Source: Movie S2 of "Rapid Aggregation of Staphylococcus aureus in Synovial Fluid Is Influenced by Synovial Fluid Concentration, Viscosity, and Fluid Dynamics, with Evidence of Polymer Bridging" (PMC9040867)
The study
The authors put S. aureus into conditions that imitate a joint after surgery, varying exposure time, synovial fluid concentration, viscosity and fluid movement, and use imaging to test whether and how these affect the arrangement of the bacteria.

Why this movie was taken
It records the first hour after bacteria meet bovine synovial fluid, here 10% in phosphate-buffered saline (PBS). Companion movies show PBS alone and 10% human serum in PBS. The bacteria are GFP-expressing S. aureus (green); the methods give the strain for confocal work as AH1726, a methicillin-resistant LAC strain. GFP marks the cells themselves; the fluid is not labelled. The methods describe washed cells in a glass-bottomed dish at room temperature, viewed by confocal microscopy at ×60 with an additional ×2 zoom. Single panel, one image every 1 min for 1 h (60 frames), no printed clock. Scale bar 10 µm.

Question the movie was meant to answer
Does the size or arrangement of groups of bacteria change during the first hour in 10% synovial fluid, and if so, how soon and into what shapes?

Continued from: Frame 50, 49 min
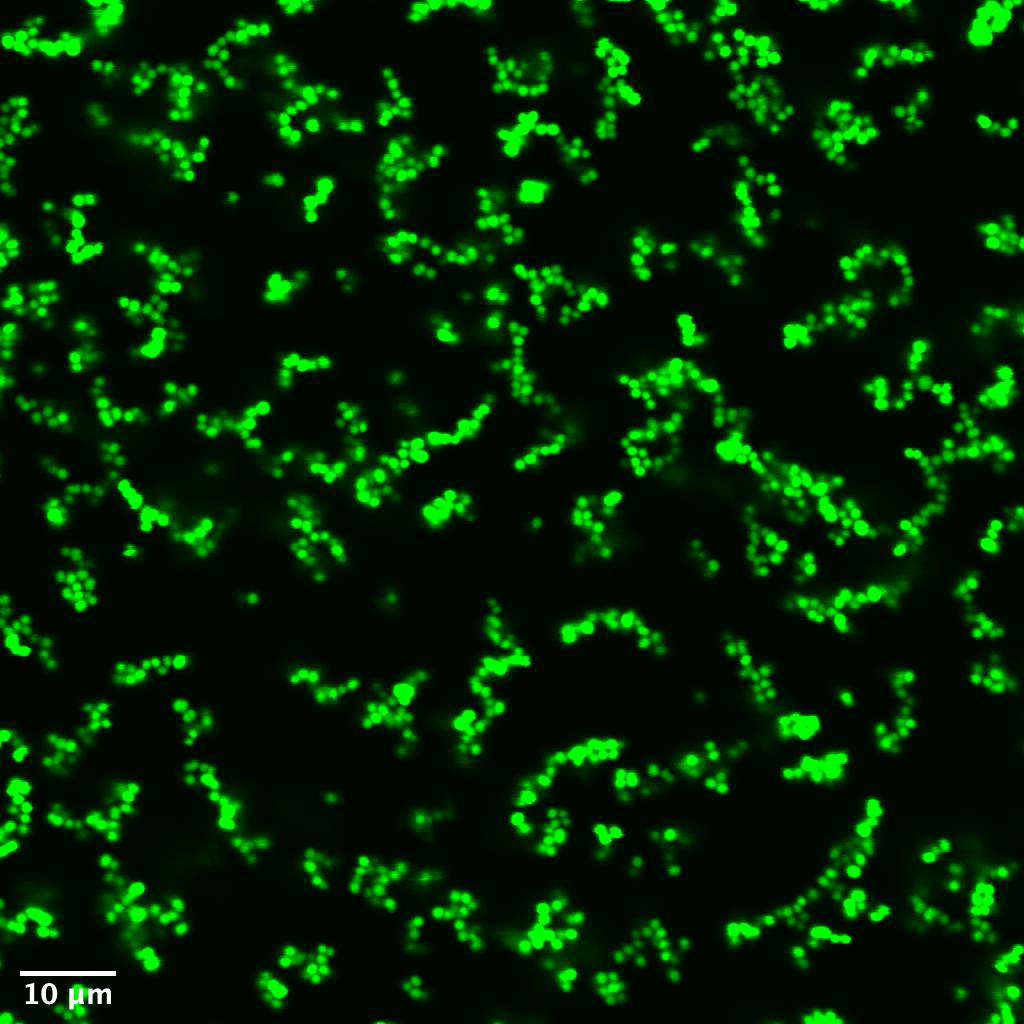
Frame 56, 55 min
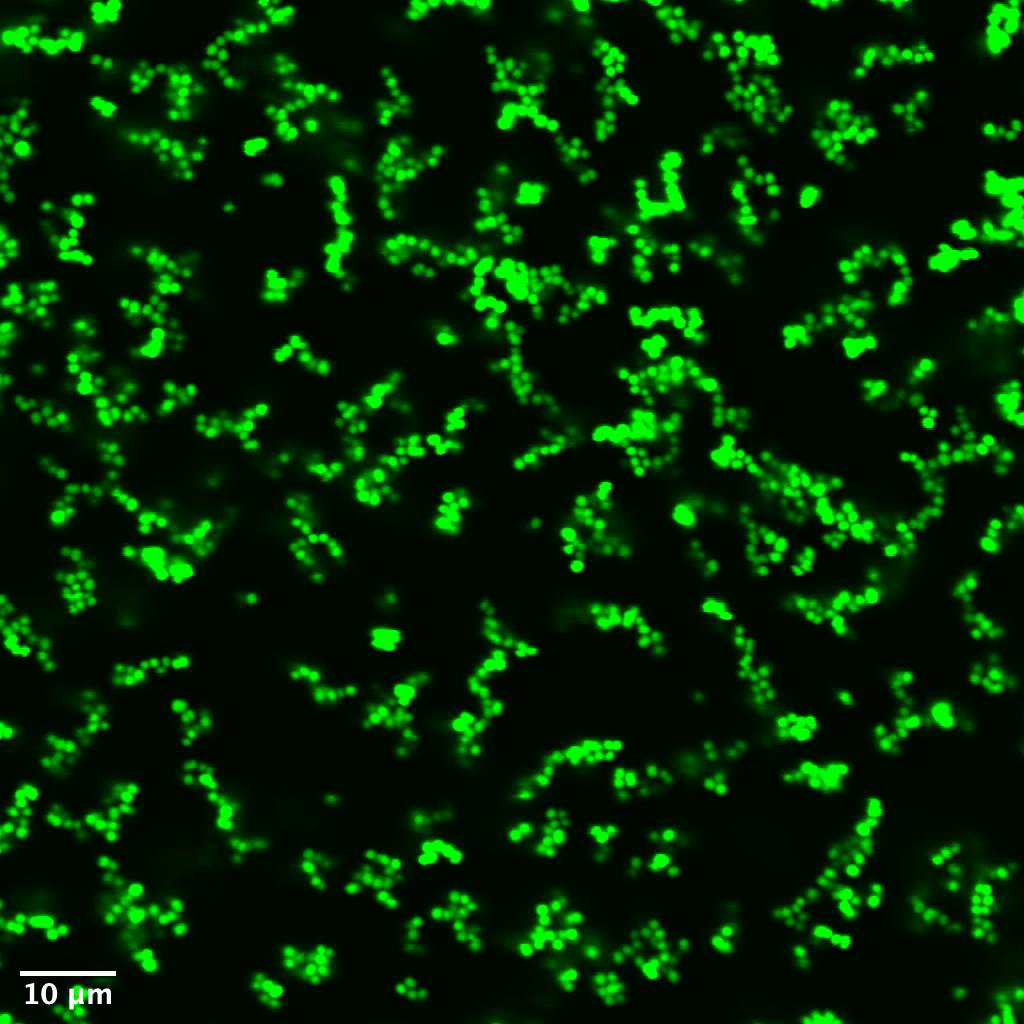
Aggregation is still fed by ready-made clusters, and capture outpaces loss although several recent joins fail: the share of in-focus cells in touching groups of 15 or more rises from about 28% at 49 min to 40% at 55. At 50 min a cluster lands in the gap between two groups above centre and welds them into a network about 23 µm wide, which holds to 55. By 54 to 55 another docks on the left-hand loop of the large network.

Two arrivals open out after landing. One goes from a compact form at 50 min to an L by 53, and a curled one straightens within a minute or two into a chain about 7 µm long beside the large network. Both fit branched clusters tipping onto the glass and pivoting at flexible contacts.

The failures come at narrow contacts. Below centre, the pair that had nearly closed the arc's gap turns away at 50 min, and at the same time the group that had docked on the long lower-right chain at 47 swings off whole. Few protein bridges probably bear the load of drag or collisions there; denser networks persist.

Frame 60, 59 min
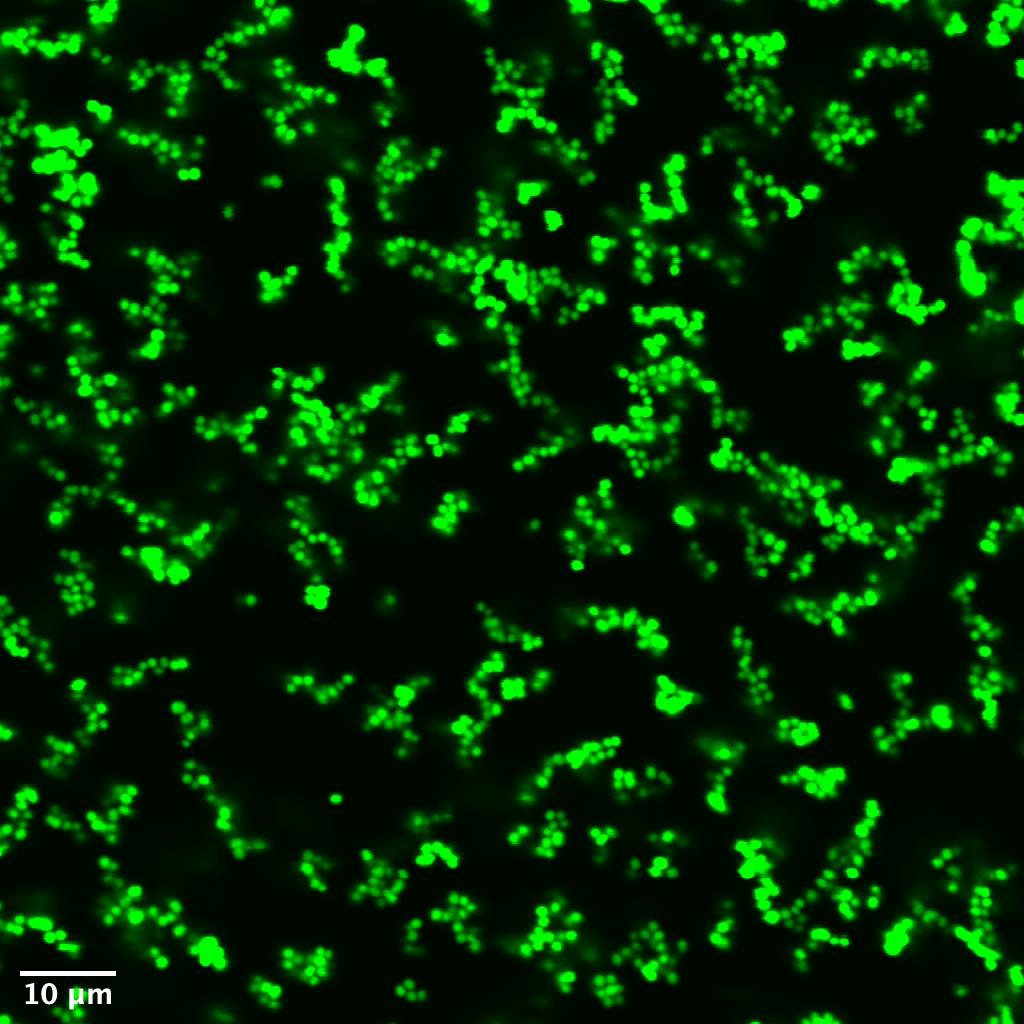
Aggregation has not plateaued by the end of the hour. Suspended clusters keep docking, and captures clearly outnumber losses. A large cluster lands on the upper-left chain by 57 min, making an aggregate about 15 µm long. Another joins the lower-right string at 56 min, forming a V that holds. Left of centre, a cluster arrives at 58 min and by 59 packs several groups into a dense network roughly 20 µm across. A compact free group seems to drift several micrometres before sticking to a chain's lower end at 57 min.

Contact does not always hold: a pair touching a branch below centre at 57 min has separated by 58, probably before enough bridges formed.

Over the hour, singles and small packets became open, branched networks, starting within eight minutes, by capture plus settling rather than division: a few isolated pairs and a packet of about four, in place since the start, have not visibly multiplied. Fibrinogen or fibronectin bridging remains likely but unseen; a PBS control can show whether the fluid is needed, not which protein binds.

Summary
*S. aureus* cells cannot swim, so they aggregate by settling, drifting and sticking on contact. At 0 min nearly all in-focus cocci are singles, pairs or packets of three to six. By 8 min over half sit in touching groups of five or more, too fast for division; isolated pairs and a packet of about four show no visible multiplication all hour. Until about 16 min, small additions extend groups that hardly move and are probably stuck to the glass. From about 22 min, growth comes mainly from clusters that assemble out of view, arrive from suspension and dock on or between settled groups. One network right of centre grows from about 17 µm at 34 min to a solid core of about 20 µm by 49, with faint contacts that may extend it past 30 µm, and others form as late as 58 to 59 min. Some landed clusters unfold or pivot, and narrow contacts fail, but captures outnumber losses. From other work, fibrinogen and fibronectin are each enough to aggregate *S. aureus* (PMC7164621), so they probably bridge the cells through surface adhesins; neither is visible here.

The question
Yes: groups enlarge and change arrangement within the hour. Enlargement is clear by 8 min and obvious when 0 and 16 min are compared. Shapes go from singles and small packets to open strings, hooks and branches (16 min), then to branched networks, some 20 µm or more across and some with dense patches (37, 49 and 59 min). The share of in-focus cells in touching groups of 15 or more rises from almost none at 8 min to about two fifths at 59 min and has not plateaued, while only about 4% remain as singles or pairs.

The movie answers size, timing and shape clearly for cells near the glass, but cause only partly. Settling crowds this plane, and some apparent joins may be overlaps in depth. The companions help: in PBS alone even more cells settle, yet about 60% remain singles or pairs at the end, so crowding alone does not make these networks. In 10% serum, groups also form but leave about 20% as singles or pairs. One movie per condition cannot say which component acts.

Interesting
1. Landed clusters open out (39 to 43 min, 50 to 53 min), and chains bend without breaking. Contacts may act as flexible tethers, with clusters spreading as they bind glass. Moderately sure, since tipping out of focus looks similar. Test with rapid z-stacks on passivated and protein-coated glass.

2. Contacts fail where few cells touch: a pair parts from the central string at 30 min, and at 50 min a pair leaves the arc below centre and a docked group leaves the lower-right chain. Denser networks mostly persist. Strength may depend on the number of bridged contacts, or on how long they have had to form, since some visitors leave within a minute. Moderately sure; overlapping but unbound cells could also "separate". Test with graded flow, comparing wild type with *clfA* and *fnbAB* mutants and labelled fibrinogen.

3. Two isolated pairs and a packet of about four, left of and near centre, stay in place from the start to 59 min, even as neighbours join. They may be held on the glass out of reach, or express few adhesins. Anchoring is not a given, because synovial fluid reduced attachment to surfaces, including glass, in other work (PMC7164621). Sure that they persist, unsure why. Test by staining surface adhesins and repeating on non-adhesive glass.

